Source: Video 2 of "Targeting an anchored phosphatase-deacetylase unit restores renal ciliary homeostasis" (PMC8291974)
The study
The authors remove AKAP220, a scaffold that holds kinases, protein phosphatase 1 and other signalling proteins, or mutate its phosphatase-binding site, in mouse inner medullary collecting duct (mIMCD3) cells, and study primary cilia and the cytoskeleton.

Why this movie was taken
It is one of three matching photobleaching (FRAP) movies: wild-type, AKAP220 knockout (this one) and the phosphatase-binding mutant. The live knockout cells express lifeact-GFP, which labels actin filaments; it is shown in greyscale, brighter meaning more signal. The paper says FRAP was done at actin fibres at cell-cell junctions (cortical actin). A 488 nm laser pulse (0.05 s) bleaches a small spot after five pre-bleach images. Imaging was on an OMX SR microscope, 60X oil objective, 37°C. The methods give one image every 100 ms for 10 s after the bleach, but the results give a 20 s time course, so the timing of this file is unsure; many frames are repeats. Single panel; no clock or scale bar is visible in the first and last frames.

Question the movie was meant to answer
Does the lifeact-GFP signal return to the bleached spot in cells without AKAP220, and if so how fast and how completely?

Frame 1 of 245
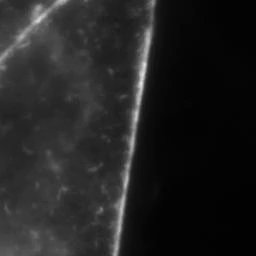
This knockout collecting duct cell holds its edge with a cortical actin bundle, which lifeact-GFP shows as a continuous, nearly straight band along its border, consistent with a cortex under tension. A second bundle crosses the cell's far corner, probably another cell-cell boundary. The side beyond the long band is almost dark, so it is either a neighbour expressing little or no probe or a cell-free space; this frame cannot say which. The short, scattered rods and flecks between the bundles are probably microvilli lying over or small actin clusters in the surface cortex, above a dim haze of unbound probe and out-of-focus filaments.

In epithelia, such cortical actin couples to adhesions and is continually rebuilt by polymerisation, severing and depolymerisation. AKAP220 normally positions kinases and PP1 that can influence these steps, so the experiment asks how the cortex behaves without it. The laser will destroy GFP in a small spot, without necessarily removing the actin, and returning signal will report fresh probe arriving. Lifeact is known to bind and release filaments within seconds or less, so recovery will mix probe exchange with actin turnover.

The band has no dark gap now, so the cell appears to be in its pre-bleach state, the baseline for recovery.

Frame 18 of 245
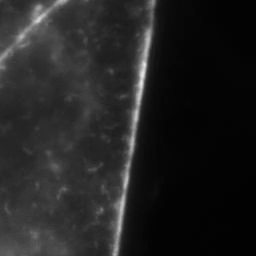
The cortical actin bundle remains in its pre-bleach steady state. The long junctional or edge band stays continuous and keeps its position and straightness, with no local gap in lifeact-GFP. The small side bulge on its inner face persists, as do the short rods and flecks in the cell surface, so these are structures that last through the interval rather than momentary fluctuations.

A stable outline does not mean the actin is static: subunits and probe can be exchanging in balance, and steady fluorescence cannot reveal that until a bleach marks one patch. The diffuse haze of free probe and out-of-focus filaments also holds steady, to within about 1%, so the balance between bound and free lifeact does not visibly shift. Overall brightness appears to have been evened out between images, however, so slow bleaching by the imaging light would be hidden and only relative changes within the cell can be trusted. Because many frames are repeats, this interval holds only three new images and may cover very little real time.

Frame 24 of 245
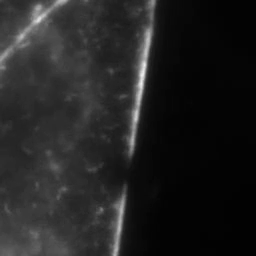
The laser has now destroyed GFP in one patch of the cortical bundle, so actin there has lost its label but has probably not been cut. The lifeact-GFP band, unbroken until just before, has an almost black gap just above the side bulge, while both flanks stay bright. The two ends remain collinear and have not drawn apart or bent; a severed bundle under tension would be expected to recoil, so this fits a bleach through intact filaments, though one early frame cannot exclude slight damage.

The cytoplasm and a small actin fleck beside the gap have also dimmed, so unbound probe was bleached along with bound. The shading fades gradually into the cell, reflecting the beam's soft edge and probably bleached probe already diffusing out.

The gap shows no clear refilling yet. Unbleached probe from the cytosol should arrive first, then replace bleached lifeact as it unbinds; actin turnover would add to this more slowly.

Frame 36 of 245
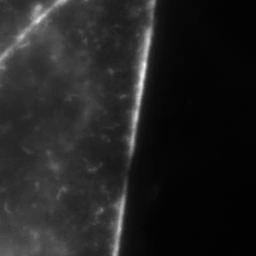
Fresh lifeact-GFP is now entering the bleached cortex and binding there. The cytosol just inside the border climbs from about 43% to 58% of its starting signal while the bundle in the gap climbs from about 17% to 31%, so a faint thread of probe again spans the gap along the bundle's original line. The two rise together, with the cytosol having made good a larger share of its loss. That fits free probe diffusing in and occupying sites as bleached probe lets go.

The margins of the gap, already part-bleached by the soft edge of the beam, have hardly changed. Bright probe moving in and bleached probe moving out may be nearly cancelling there, which would let the centre recover ahead of the edges.

The returning signal retraces the old path with no bend or retraction, strengthening the case that the actin was never cut. In other cells lifeact FRAP half-times are about 0.5 to 2.3 s (PMC10976963, PMC5920084), and junctional actin usually turns over more slowly. This early phase therefore probably reports mostly probe exchange and says little yet about how losing AKAP220 affects filament turnover.

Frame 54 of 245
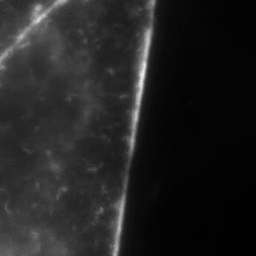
Lifeact-GFP keeps refilling the bleached cortex, and the bundle is continuous again at about 45% of its starting signal, still clearly dimmer than its flanks. The centre of the gap has regained about a third of what it lost, the margins only about a seventh, so the bleached zone grows shallower and also about a fifth wider. Uniform exchange with a well-mixed cytosol would refill every part in the same proportion. The widening instead suggests that probe also spreads along the border, unbinding and rebinding as it goes. The total deficit shrinks too, so the border is gaining probe from the wider cell as well. No sharp bright edge moves inward, which argues against labelled filaments sliding or growing in from the ends.

The cytosol beside the bundle is still rising, from about 58% to 67%, so free probe there is not yet restored. Diffusion, repeated rebinding and release of bleached lifeact may all set the pace, with actin turnover possibly adding a slower share.

The side bulge and nearby surface flecks stay put, so the cortex refills without visible remodelling. This partial recovery cannot yet reveal its final extent, or whether losing AKAP220 changes the rate.

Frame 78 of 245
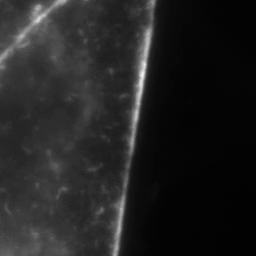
The bleached cortex keeps gaining lifeact-GFP, more slowly now. The bundle in the gap climbs to about 57% of its starting signal, and its centre has made good about half of its loss. The cytosol beside it rises in step, from about 67% to 75%, so the local supply of free probe is still being restored. The remaining rise therefore cannot be assigned to bleached lifeact leaving its sites alone; diffusion slowed by repeated binding to filaments would look much the same. A slower share could come from subunits turning over within the filaments, which this signal cannot separate.

The bleached zone continues to broaden while it fills. Its margins brighten less than its centre, probably because bleached probe arriving from the centre offsets the fresh probe coming in. That makes the gap blend into its flanks sooner than it truly recovers.

The bundle stays straight and the side bulge holds its place, so knockout cortical actin exchanges label while its architecture is maintained. No plateau is clear yet, so an immobile fraction cannot be judged.

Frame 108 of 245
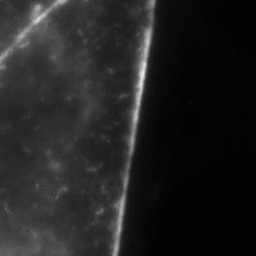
The bleached cortex is still exchanging probe, and its gain is slowing only gradually. The bundle in the gap rises from about 57% to 67% of its starting signal, and the neighbouring cytosol rises too, from about 75% to 81%. Free probe near the border is therefore still below its starting level, so its supply may still help limit recovery. The remaining deficit could also reflect bleached lifeact rebinding locally, sites that exchange slowly, or GFP lost to the pulse that the cell cannot replace.

The refilled stretch is uneven, and its bright and faint spots closely match those present before the bleach. The part toward the bright flank was already the faintest. Probe is therefore returning in proportion to the filaments that were there, which argues that the bundle's actin survived the pulse largely intact and that its filament pattern has held while the label exchanged.

The bundle, bulge and surface flecks keep their places, so knockout actin shows no visible remodelling. Recovery is slowing, but no plateau is established.

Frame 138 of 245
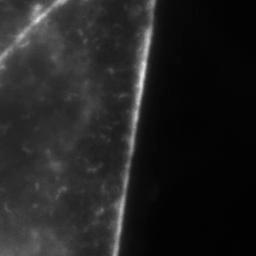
The bleached cortex continues its slow recovery. Lifeact-GFP rises by a similar amount through the whole refilled stretch, taking it from about 67% to 73% of its starting signal, and the cytosol beside it also edges up, to about 85%. Allowing for a slight dimming of the distant bundle, the centre has regained about 70% of what it lost. The margins, which lagged earlier, are now catching up. That fits a bleached zone that first broadened and is now fading into the larger pool of bright probe. It needs no special filament population near the bright flank, because that stretch was fainter before the bleach too.

Away from the border, the surface flecks keep their positions and nearly their brightness. Small differences in their outlines are too slight to count as loss of filaments or shortening microvilli. The long bundle stays straight in the same position, so knockout junctional actin keeps its form while still exchanging probe. The curve is still climbing, so the remaining deficit is not evidence of an immobile pool.

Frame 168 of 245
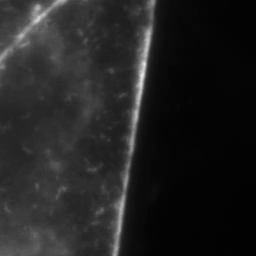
The bleached cortex is still gaining lifeact-GFP, though slowly. The refilled stretch rises from about 73% to 77% of its starting signal while the flanks farther along the border slip slightly, so relative to them it has regained nearly 80% of its loss. The gain is small but steady from image to image. Binding of fresh probe therefore still outpaces loss, and balance has not been reached. The remaining deficit could reflect GFP lost from the local supply or slowly exchanging actin, so it cannot be read as an immobile fraction.

A faint shoulder on the inner face of the refilled bundle becomes a little clearer. The same shoulder was there before the bleach, and it brightens in step with the bundle, so lifeact is relabelling an existing actin structure rather than reporting filaments newly joining the cortex.

The main bundle, side bulge and surface flecks hold their places. Without AKAP220, this cortex still keeps its architecture while exchanging probe.

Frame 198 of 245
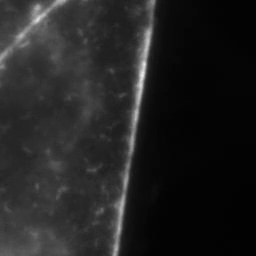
The bleached cortex completes most of its remaining recovery and then levels off. Lifeact-GFP in the refilled stretch climbs from about 77% to 82% of its starting signal by around frame 186 and changes little after that, so binding and release are now close to balance. Against the flanks farther along the border, which have dimmed by several per cent, the centre has regained about 85% of its loss. The steady signal does not mean the actin has stopped exchanging, because once bleached and bright probe are mixed, continuing turnover becomes invisible again.

The cytosol beside the bundle is also flattening, near 90% of its starting level. A shared approach to balance suggests that part of the missing signal is GFP destroyed by the pulse and not yet replaced from the rest of the cell.

The shoulder on the bundle's inner face keeps regaining probe along with it, and nearby surface flecks keep their places. The straight bundle and side bulge persist, so this AKAP220-null cortex recovers most of its label without visible reorganisation. Whether that recovery is unusually slow or incomplete needs the wild-type cells.

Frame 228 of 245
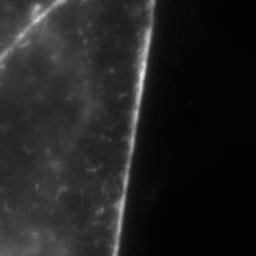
The bleached cortex holds close to a plateau: lifeact-GFP in the refilled stretch stays at about 82 to 83% of its starting signal, and any further gain is about as small as the variation between images. Relative to the unbleached flanks farther along the border, which dim slightly, the centre has regained close to nine-tenths of its loss. Probe binding and release are probably near balance. The margins of the bleached zone have now caught up with its centre, as expected once spreading and exchange have mixed bleached and bright probe along the border.

The small remaining deficit could be slowly exchanging actin, but GFP destroyed by the pulse could account for some of it, since the cytosol beside the bundle is also still short of its starting level.

Surface flecks keep their places and overall brightness, and slight changes in their texture are too small and brief to show filaments rearranging. The straight bundle and side bulge also hold, so the knockout junctional cortex again shows exchange without visible remodelling. Whether losing AKAP220 slows or limits that exchange still depends on the wild-type comparison.

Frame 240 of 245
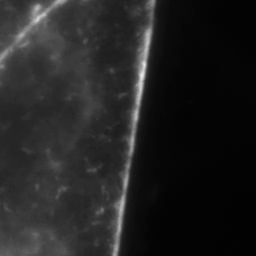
The bleached cortex stays at or very near its plateau: the refilled stretch gains no clear further lifeact-GFP. It stands at about 83% of its own starting signal, with about 80% of the lost signal back, or nearly 90% when the slight dimming of the distant flanks is allowed for. Bright and bleached probe have probably mixed, so binding and release continue unseen. Much of the contrast with the bright flank was present before the bleach and so is not a failure to recover.

The surface flecks, straight bundle and side bulge still hold their places. Cortical actin without AKAP220 therefore does take up fresh probe after bleaching, quickly at first and then slowly, with its architecture intact and a modest deficit left. Probe exchange and diffusion probably dominate that curve. How much filament turnover contributes, and whether AKAP220 loss changes it, needs a label on actin itself and comparison across many wild-type and phosphatase-binding-mutant cells.

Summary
This AKAP220-null cell keeps a straight cortical actin bundle along its border, to which lifeact-GFP binds reversibly. The file holds 41 distinct images, each repeated about six times: four before the bleach and 37 after. Real time between images is not shown. Overall brightness appears evened out between images, so changes are relative to the rest of the cell.

By frame 24 the laser had cut the bundle's signal in one stretch to about 17%, with no recoil or bending. The bundle and the cytosol beside it then refilled together. The bundle reached about 31% of its starting signal at frame 36, 45% at 54, 57% at 78, 67% at 108, 73% at 138, 77% at 168 and 82% by about 186, then barely changed through 240. The bleached zone became shallower and wider, its centre recovering ahead of its margins. Free probe probably diffused in, bound, let go and rebound, spreading along the border as well as arriving from the cytosol. Actin turnover may have added a slower share.

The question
Lifeact-GFP clearly returns without AKAP220. About 80% of the lost signal is back by frame 240, or about 87% after allowing for dimming of the distant bundle. Half of the loss is recovered about 9 to 10 images after the bleach (frames 78-84). If the 41 images span the 20 s time course, that is about 5 s; at 100 ms per image it is about 1 s.

In the matching movies, measured the same way, the wild-type cell takes about 3 images and reaches about 96%, and the phosphatase-binding mutant about 7 images and 88%. The knockout cell is the slowest of the three, but this is one cell of each kind. It also has the greatest contrast between bundle and adjacent haze (about 3.5-fold, against 1.7 in wild type and 2.8 in the mutant). More binding sites per free probe would slow recovery even if actin turnover were unchanged. Lifeact half-times of 0.5 to 2.3 s in other cells (PMC10976963, PMC5920084) also mean that this curve mostly reports the probe. GFP destroyed by the pulse could explain some of the deficit, so it is not a measured immobile fraction.

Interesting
The refilled bundle regains its earlier pattern of bright and faint spots and its inner shoulder almost exactly (frames 1 and 240). The actin pattern therefore lasted while the probe on it was exchanged. I am confident of this; repeating FRAP with labelled actin in the same cell would show how fast the filaments themselves renew.

The gap widens by about 40% by frame 78 while its centre fills, and similar widening occurs in the other two movies. Probe hopping between filaments along the border would do this. I am fairly confident of the widening and less so of the cause. Varying the spot size would separate diffusion-limited from release-limited recovery.

Across the three movies, recovery is slower where the bundle is brighter relative to its surroundings. AKAP220 loss might slow the probe by leaving more filament to bind, rather than by changing turnover. With three cells this is only a suggestion; plotting half-time against the bundle-to-cytosol ratio in many cells of each type would test it.

